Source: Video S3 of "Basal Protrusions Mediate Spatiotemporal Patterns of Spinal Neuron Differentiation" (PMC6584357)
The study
The authors label small numbers of cells in the spinal cord of living, anaesthetised zebrafish embryos, film them by confocal time-lapse between about 18 and 42 h post fertilization, and follow how cell shape changes as neurons form.

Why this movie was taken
Most neurons come from progenitors at the apical surface, but a scarce population, non-apical progenitors (NAPs), is known from earlier work to divide elsewhere. This movie follows a NAP, to compare it with differentiating neurons. Labelling is mosaic, by mRNA injection at the 16-64-cell stage; the greyscale signal is a membrane-tagged fluorescent protein (which one is not stated for this movie). No mutant or treatment is mentioned. Single panel, maximum projection of a confocal stack, dorsal view; the caption also says "dorsal to top", which does not fit a dorsal view, so orientation is unsure. Other labelled cells are in view; the caption does not mark which is the NAP. Clock in minutes, 0 to 860, about 3 min per frame (calculated). Scale bar 10 µm.

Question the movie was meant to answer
How does the shape of a non-apical progenitor, and of any cells it produces, change over time?

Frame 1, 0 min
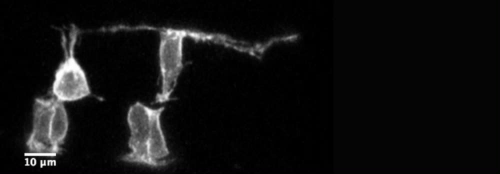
The zebrafish spinal cord at this stage is a neuroepithelium whose progenitors span from an apical surface at the midline to a basal surface at the lateral edge. Most are known to divide apically, and daughters that become neurons detach from the midline and grow axons. Non-apical progenitors (NAPs) divide away from it; in zebrafish spinal cord, those followed so far lost apical contact before mitosis and gave two neurons (PMC5356445). The movie asks what shape such a cell adopts before dividing, and what its daughters do.

The membrane label suggests that the midline runs between the two tiers of cells, with basal surfaces facing outward. On one side, two pairs of closely apposed columnar cells with spread basal feet look like neuroepithelial progenitors, possibly sisters. Opposite them, an elongated cell touches the basal surface, where a thin process about 70 µm long runs lengthwise, and tapers toward the midline. This resembles the T shape that differentiating neurons and NAPs are both known to take here (PMC7550624), so it is a NAP candidate, although the projection does not prove that it owns the whole process.

The brightest cell differs: its broad, condensed soma sits at the presumed midline, tethered basally by two thin strands, with a short, bulb-tipped protrusion near its apical side. Rounding at the apical surface on stretched basal strands suggests a progenitor in mitosis, but no cleavage is visible yet.

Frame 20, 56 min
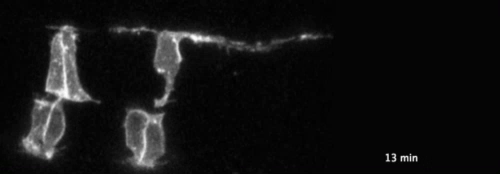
The brightest cell was a progenitor in mitosis and has now divided. Its soma splits between 1 and 3 min on the movie's clock, the two daughters sitting side by side along the presumed midline, each with one of the thin basal strands. Both then refill those strands, and by 13 min they are paired columns spanning from midline to basal surface. This is an apical progenitor division with the basal process probably split before cytokinesis, since both strands were present before the soma cleaved; that lets each daughter rebuild a neuroepithelial shape quickly. The bulb-tipped protrusion stays at one daughter's apical end. The pair across the midline from the basally placed cell was present from the start and did not divide.

The basally placed cell is the better NAP candidate: its soma is compact at the basal surface, and its apical part has thinned to a hooked stalk, though a differentiating neuron could do the same. The lengthwise process reaches about 10 µm further while the soma holds still: a faint filament leads within about 6 min and a thicker process follows by 13 min, ending close to the edge of view. A gap now separates this process from the daughters, so it probably belongs to the basal cell.

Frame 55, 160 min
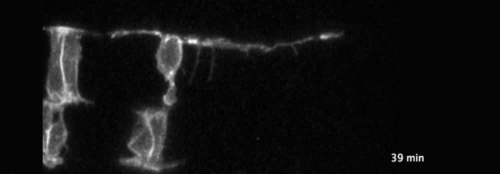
The basally placed cell is remodelling its sides while keeping both ends in place. Between 18 and 30 min on the movie's clock its soma puts out short spikes flanking the apical stalk, then withdraws them. By 39 min the soma is a smooth oval at the basal surface, and the stalk is a thin neck ending in a bulb still close to the midline. Rounding might precede a non-apical mitosis, but a detaching neuron could also look like this, and the cell has not divided.

The lengthwise process now appears to meet the soma's basal end as two unequal arms, strengthening the link to this cell. From about 28–30 min the long arm sprouts fine, filopodium-like branches toward the midline, probably actin-based exploration. Its tip is held at the image edge until the field shifts near 30 min; it then lies about 54 µm from the soma, so growth since 13 min is a few micrometres at most.

The new daughters, on the same side, stay columnar and paired, consistent with neuroepithelial character. Across the midline, one cell of the opposite pair bulges sideways, possibly around a moving nucleus, and that pair's basal feet spread along the outer surface.

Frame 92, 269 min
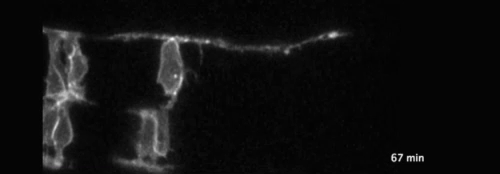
The basally placed cell is reshaping its apical half rather than entering mitosis. By 44 min on the movie's clock the bulb on its stalk is gone, leaving a narrow taper. Short-lived spikes appear near the stalk and along the soma's side, and by 67 min the soma has lengthened toward the midline, from about 14 to 18 µm, as the stalk shortens. Cytoplasm, perhaps with the nucleus, is probably moving apically. This weakens my suggestion that the earlier oval shape heralded mitosis, without excluding a later one.

Its lengthwise process looks like a maintained scaffold: the long arm's tip hardly advances, while its two long midline-directed filopodia largely withdraw by 53 min and a short one is present at 67 min. The short arm comes close to the daughters' basal feet, with at most a faint, fluctuating link between them.

Between the columnar daughters of the first division, gaps open, close and reopen while both ends stay joined, possibly around nuclear bulges or unlabelled cells. In the pair across the midline, the earlier bulge has subsided.

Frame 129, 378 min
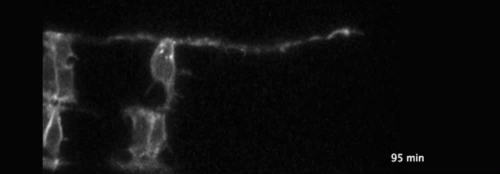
The basally placed cell reverses its apical-ward shape change. From 67 to 81 min on the movie's clock its soma shortens back toward the basal surface, from about 18 to 15 µm, again drawing out a thin apical stalk near the midline. My suggestion of cytoplasm moving apically therefore described at most a passing excursion; contents probably shuttle while both ends stay anchored. By 86–90 min the stalk region puts out spikes, including a long thin one angled toward the midline, which shortens by 95 min. The cell stays polarised and undivided, so this still fits either a NAP or a neuron.

Its long arm now advances: the tip lies several micrometres farther from the soma, reaching about 60 µm by 86–89 min, more than field drift explains. The bulb gives way to a tapered end with a faint leading filament, suggesting active growth, though axon versus basal protrusion stays open.

The columnar daughters close their large gap into a seam by 72 min, with only small gaps afterwards, and one forms a hooked notch by 95 min, perhaps around an unlabelled neighbour. The opposite pair remains columnar.

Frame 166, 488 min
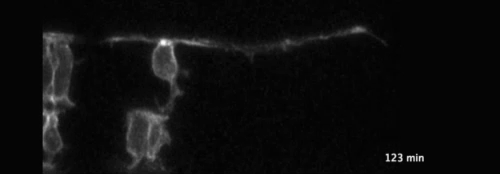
The basally placed cell is still undivided and now concentrates labelled membrane at its basal pole. Several bright spots scattered through its soma at 95 min on the movie's clock shift about, reaching the side membranes at 108 min; from 114 min one large spot dominates, settling where the soma meets its arms by 118 min. These are probably endosomal or Golgi membranes, and could supply the growing process; no marker tests this. A centrosomal position is less likely while the apical stalk persists, because in differentiating neurons here the centrosome starts at the apical surface and is withdrawn with the apical process (PMC9638849). The soma, briefly angular at 108 min, becomes a smooth oval, but the stalk persists, so rounding alone again does not signal mitosis.

Its arms behave unequally. The long arm's tip sends out a leading filament from about 108 min, and its thicker end follows mainly after 114 min, as in growth-cone-like exploration. The short arm's faint outer end fades by about 102–104 min, leaving a gap to the daughters' feet.

The cells of the opposite pair narrow basally into tapered ends, perhaps as their contents move apically. The notch in the columnar daughter has closed.

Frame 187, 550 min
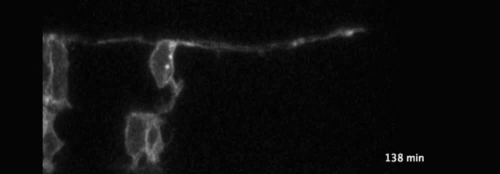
The basally placed cell is redistributing internal membrane. On the movie's clock, the single basal spot leaves the basal pole by 127–128 min; two prominent spots flank that pole at 131 min, lie near opposite ends of the soma at 133 min and are closer again by 138 min. So the basal "settling" I described was temporary. These are probably mobile endosomes or Golgi. A separating pair of centrosomes before mitosis is unlikely while the cell keeps its apical stalk, and the cell has not rounded.

Its apical stalk broadens into a ragged, sheet-like protrusion by 131–133 min, then thins to an angular strand still reaching the midline, while the soma tapers apically. The attachment is being remodelled without being lost.

The long arm pauses: its leading filament is mostly gone by 128 min and its thick end draws back by about 3 µm, although a swelling along it moves slightly toward the tip, possibly carrying membrane. The short arm's outer end becomes visible again from about 126 min. In the opposite pair, one cell extends a pointed side projection, then loses it and narrows beside its partner.

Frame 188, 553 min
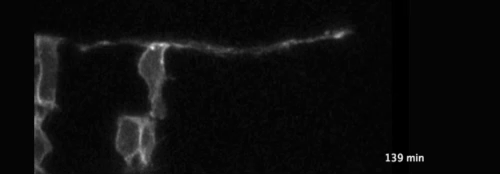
The basally placed cell rebuilds its apical half. Between 138 and 139 min on the movie's clock, the angular thread is replaced by a thick process merging smoothly with the soma. It contains a brighter strand ending in a small spot beside the opposite pair at the midline, probably the retained apical endfoot, and a fainter, blunt lobe alongside. Cytoplasm has probably flowed into the stalk while protrusive membrane spread around it. The widest part of the soma stays basal, so the nucleus probably has not moved to the midline. The whole field shifts at this step, so changed imaging depth or a pause in recording may exaggerate the speed.

The bright spots now lie at both basal corners and along one side, as expected of mobile internal membranes rather than a stable pair of centrosomes. The short arm's outer end is clearer and bulb-tipped, perhaps regrown, while the long arm's length is essentially unchanged. The cell remains undivided and anchored at both ends, and the opposite pair stays columnar.

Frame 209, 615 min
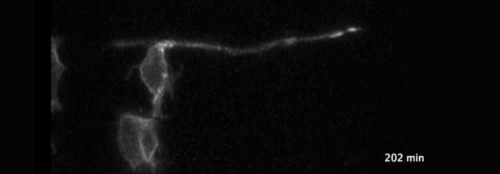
The basally placed cell withdraws its short arm while holding the long one. From about 142 to 172 min on the movie's clock, a faint thread appears to link the short arm to the columnar daughters' basal foot. A gap returns by about 178 min, and the arm loses roughly a third of its length by 202 min. This retraction suits a transient, exploratory basal protrusion, or competition between arms before one becomes an axon; in spinal neurons filmed elsewhere, both basal arms are withdrawn before the axon forms (PMC7550624). The long arm advances only slightly, with a leading filament from 160 min and a brighter end following by 181 min.

The apical thickening I reported was a brief excursion: by 148 min the soma is again a compact basal oval on a thin stalk. From 181 min side spikes reappear, and by 202 min filopodia flank a spindle-shaped soma, probably reflecting renewed actin activity. Bright internal spots keep moving without stable pairing. The cell remains undivided and tethered near the midline.

The opposite pair remains joined, one cell now lens-shaped. The columnar daughters are drifting out of view, so their narrowing is not biological.

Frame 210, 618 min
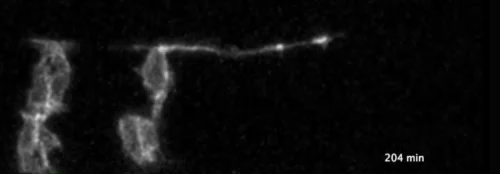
The basally placed cell has pulled in most of its side filopodia, leaving one short spike on a spindle-shaped soma, so that burst of surface activity was brief. It remains undivided, and its stalk still reaches the opposite pair at the midline.

The distal part of its long arm is shorter: the distance from soma to bend is unchanged, but the bright tip now lies about 10 µm nearer, with a faint filament ahead of it. Partial retraction of an exploratory tip is likely. However, the whole field has been re-centred and looks brighter and coarser, so changed imaging conditions or an unrecorded pause could exaggerate the speed. The short arm persists, clear of its neighbours.

The columnar daughters of the first division are back in view, still paired and basally attached, confirming that their apparent narrowing was drift. Their apical ends meet the pair facing them in bright bands, supporting the inferred midline. One cell of that facing pair has a hooked side lobe, probably shaped around an unlabelled neighbour.

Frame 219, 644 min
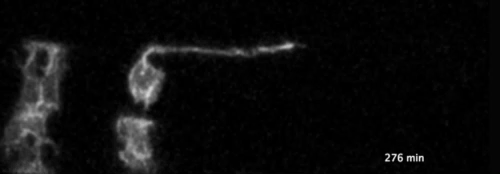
The basally placed cell appears to release its apical attachment. On the movie's clock its stalk thins to a tapered point by 228–236 min, only a faint thread spans toward the midline at 244–252 min, and from 260 min a gap separates the soma from the opposite pair. Short spikes keep probing from the soma's apical end, perhaps retraction remnants. A thread too fine or dim to detect could persist.

At the other end, the short arm is gone by 244 min, and the soma hangs from the long arm by a hooked neck that lengthens as the body rounds up away from the basal surface. The long arm holds its length until about 244 min, then its bright tip draws back by about 8 µm, supporting true retraction rather than a re-centring artefact. Detachment plus arm loss fits a differentiating neuron; it could equally precede non-apical mitosis, since spinal NAPs are known to lose apical contact before dividing (PMC5356445). No division has occurred.

The opposite pair stays joined, and gaps reopen between the columnar daughters near their basal ends.

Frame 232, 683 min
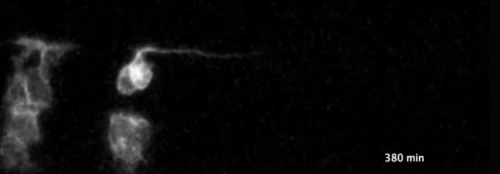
The basally placed cell divides away from the midline, identifying it as the non-apical progenitor. Detachment and arm loss were therefore preludes to mitosis; they do not argue against neuronal commitment, since spinal NAPs already express the neuronal marker HuC/D as they divide (PMC5356445). Until 348 min on the movie's clock its soma still puts out and withdraws spikes toward the midline. By 356–364 min it is smooth and rounded, with a bright rim, probably through cortical tension and mitotic swelling, and the gap to the opposite pair is wide and dark. By 372 min a bright partition splits it into two apposed bodies.

The long arm shortens gradually beforehand, then thins abruptly by 356 min and loses its bright tip, but a fine thread survives division. Its membrane and cytoplasm were probably drawn into the rounding soma. At 380 min the thread's neck appears to meet the brighter daughter, suggesting unequal inheritance, although overlap in the projection could produce both the brightness and this apparent connection.

The columnar daughters of the first division spread a basal foot along the outer surface while keeping their midline contact; neither they nor the opposite pair divide in this interval.

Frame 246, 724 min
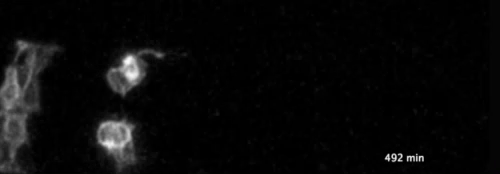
The NAP's two daughters stay paired away from the midline without rebuilding a midline-to-basal column. The inherited arm stays joined to the brighter daughter as the bodies rearrange, strengthening the case for unequal inheritance. From 396 min on the movie's clock a swelling forms on its near segment and holds position, while the fine thread beyond fades and shortens, mostly after 452 min. The old distal process is probably being resorbed; the swelling could be gathered membrane or a new growth tip. The dimmer sister shows no arm, only a midline-directed taper at 460 min that shrinks to a small point by 492 min.

The apical progenitors around them keep cycling at the midline. One daughter of the first division rounds apically at 420 min, splits at 428 min and is back to columns by 436 min; its sister rounds at 484 min and is narrow again at 492 min, probably dividing too. That gives cycles of roughly 7–8 h. In the pair opposite the NAP, one cell rounds at 428–436 min on a basal process that appears doubled and is two cells at 444 min; another rounds there at 492 min, already two-lobed. A cell facing the first division's daughters rounds at 396 min and is two by 404 min.

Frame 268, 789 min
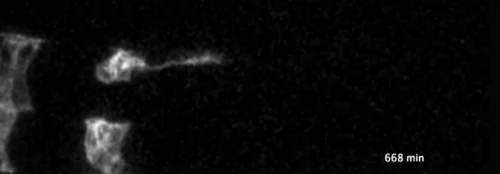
One NAP daughter is probably differentiating as a neuron by growing a new axon, rather than reusing the inherited arm. That arm shrinks to a short hooked, then forked, remnant by 508–532 min on the movie's clock and to faint stubs by 548 min, so the earlier swelling was not a lasting growth tip. From 556 min a broad, growth-cone-like lobe appears beside the brighter daughter. It becomes a process that roughly doubles in length between 612 and 668 min, with a thin shaft behind a thicker, ragged tip. In these neurons the nascent axon is known to form without microtubules, with actin leading and microtubules aiding its later stability and widening (PMC9638849). By 668 min the shaft appears to merge with the brighter daughter, though overlap leaves ownership uncertain.

The daughter pair probes toward the midline twice, with tapers at 604–612 and 652–660 min that are gone by 620 and 668 min; the dimmer sister makes the first. Neither regains visible apical contact. The pair stays together and undivided.

By contrast, the two-lobed apical progenitor opposite them has given way to columns by 500–508 min. This fits completed apical division and restored neuroepithelial shape.

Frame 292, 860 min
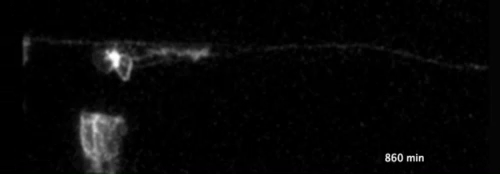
Both NAP daughters now probably become neurons, which would make this a terminal neurogenic division away from the midline. The first axon speeds up, its tip advancing about 0.4 µm/min between 668 and 700 min on the movie's clock and about 0.8 µm/min from 708 to 772 min, when it lies roughly 100 µm from the somata. Its growth cone reaches the edge of view at about 800 min and is gone by 812 min. The shaft left behind is thin and smooth, as expected of a consolidated axon.

A second bright protrusion beside the somata, present from about 676 min, grows into a shorter process with a broad, ragged tip, following the same direction. By 804–860 min two strands diverge near the somata, so it is probably the sister's axon, perhaps guided by the first or by shared cues, though a branch of one neuron remains possible. Axons of sister neurons from spinal NAPs are known to grow close together and to be hard to separate (PMC5356445).

Membrane concentrates between the daughters, perhaps as Golgi or endosomes supplying growth. Neither daughter divides or regains midline contact. Another fine process, visible from about 700 min, extends along the basal surface from the side of the first division's descendants; its owner is unclear. The opposite midline cells stay columnar.

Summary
The zebrafish spinal cord makes neurons from progenitors that mostly divide at the midline, and sometimes from progenitors that divide away from it. At 1–3 min a midline progenitor divides, its basal process already split, and its daughters rebuild columns by 13 min on the NAP's side of the midline. One of them divides apically at 428 min and the other rounds apically at 484 min, so this lineage cycles in roughly 7–8 h. Across the midline, other apical progenitors divide at about 404, 444 and 492 min and also regain columns.

The NAP keeps a basal soma, an apical stalk and two unequal lengthwise basal arms while its surface and contents remodel. Its short arm is lost by 244 min, its last visible apical thread is at 252 min, and its long arm shortens. It rounds by 356–364 min and is two cells by 372 min. Its daughters stay off the midline while the inherited arm disappears, leaving faint stubs by 548 min. Axon-like growth starts at 556 min, and a second process follows from about 676 min.

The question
A NAP first resembles a differentiating neuron: stalked, with basal arms (0–139 min). It then withdraws the short arm, detaches and rounds (175–364 min), and divides non-apically into two small bodies (372 min). These never rebuild midline-to-basal columns, though they briefly probe toward the midline (460, 612 and 660 min). After the inherited arm is resorbed, a process with a growth-cone-like tip extends out of view (556–804 min), and a shorter second one follows (clearest at 804–860 min). A neuron filmed in the same study also withdraws its basal arms before growing an axon, but without an intervening division.

The movie answers clearly for the NAP's shape and division site, and partly for its daughters. Neuronal identity rests on shape alone, and the overlapping somata leave it uncertain whether each daughter owns one axon; both readings fit the two-neuron outcome reported for spinal NAPs (PMC5356445). This is a single NAP.

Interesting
1. The NAP's basal arms are temporary. The long one reaches 60–65 µm, then shortens before mitosis, and its remnant is resorbed before axon growth. In spinal neurons such arms are microtubule-based, average about 43 µm, are enriched in DeltaD and are thought to delay differentiation of distant cells; NAPs are reported to show the same behaviour (PMC7550624). Loss of the arms is clear here; signalling by this cell is not shown. Test: image Delta and a Notch reporter around a NAP, and ablate its arms by laser.

2. The surviving arm appears to pass to the brighter daughter, whose process probably grows first. Unequal inheritance might bias axon timing or fate. Confidence is low to moderate because of overlap and a sample of one. Test: follow many divisions in 3D with two-colour sister labelling and neuron-subtype markers.

3. The NAP's apical attachment disappears about two hours before division, after long remodelling. Spinal NAPs followed elsewhere also lost apical contact before mitosis (PMC5356445), and in neurons of this tissue the centrosome is withdrawn with the apical process (PMC9638849). Detachment might therefore permit off-midline mitosis by bringing the centrosome to the soma. Visible separation is well supported, though a dim thread could persist; causation is untested. Test: film Par3, N-cadherin and centrosome reporters, then stabilise or sever the attachment.

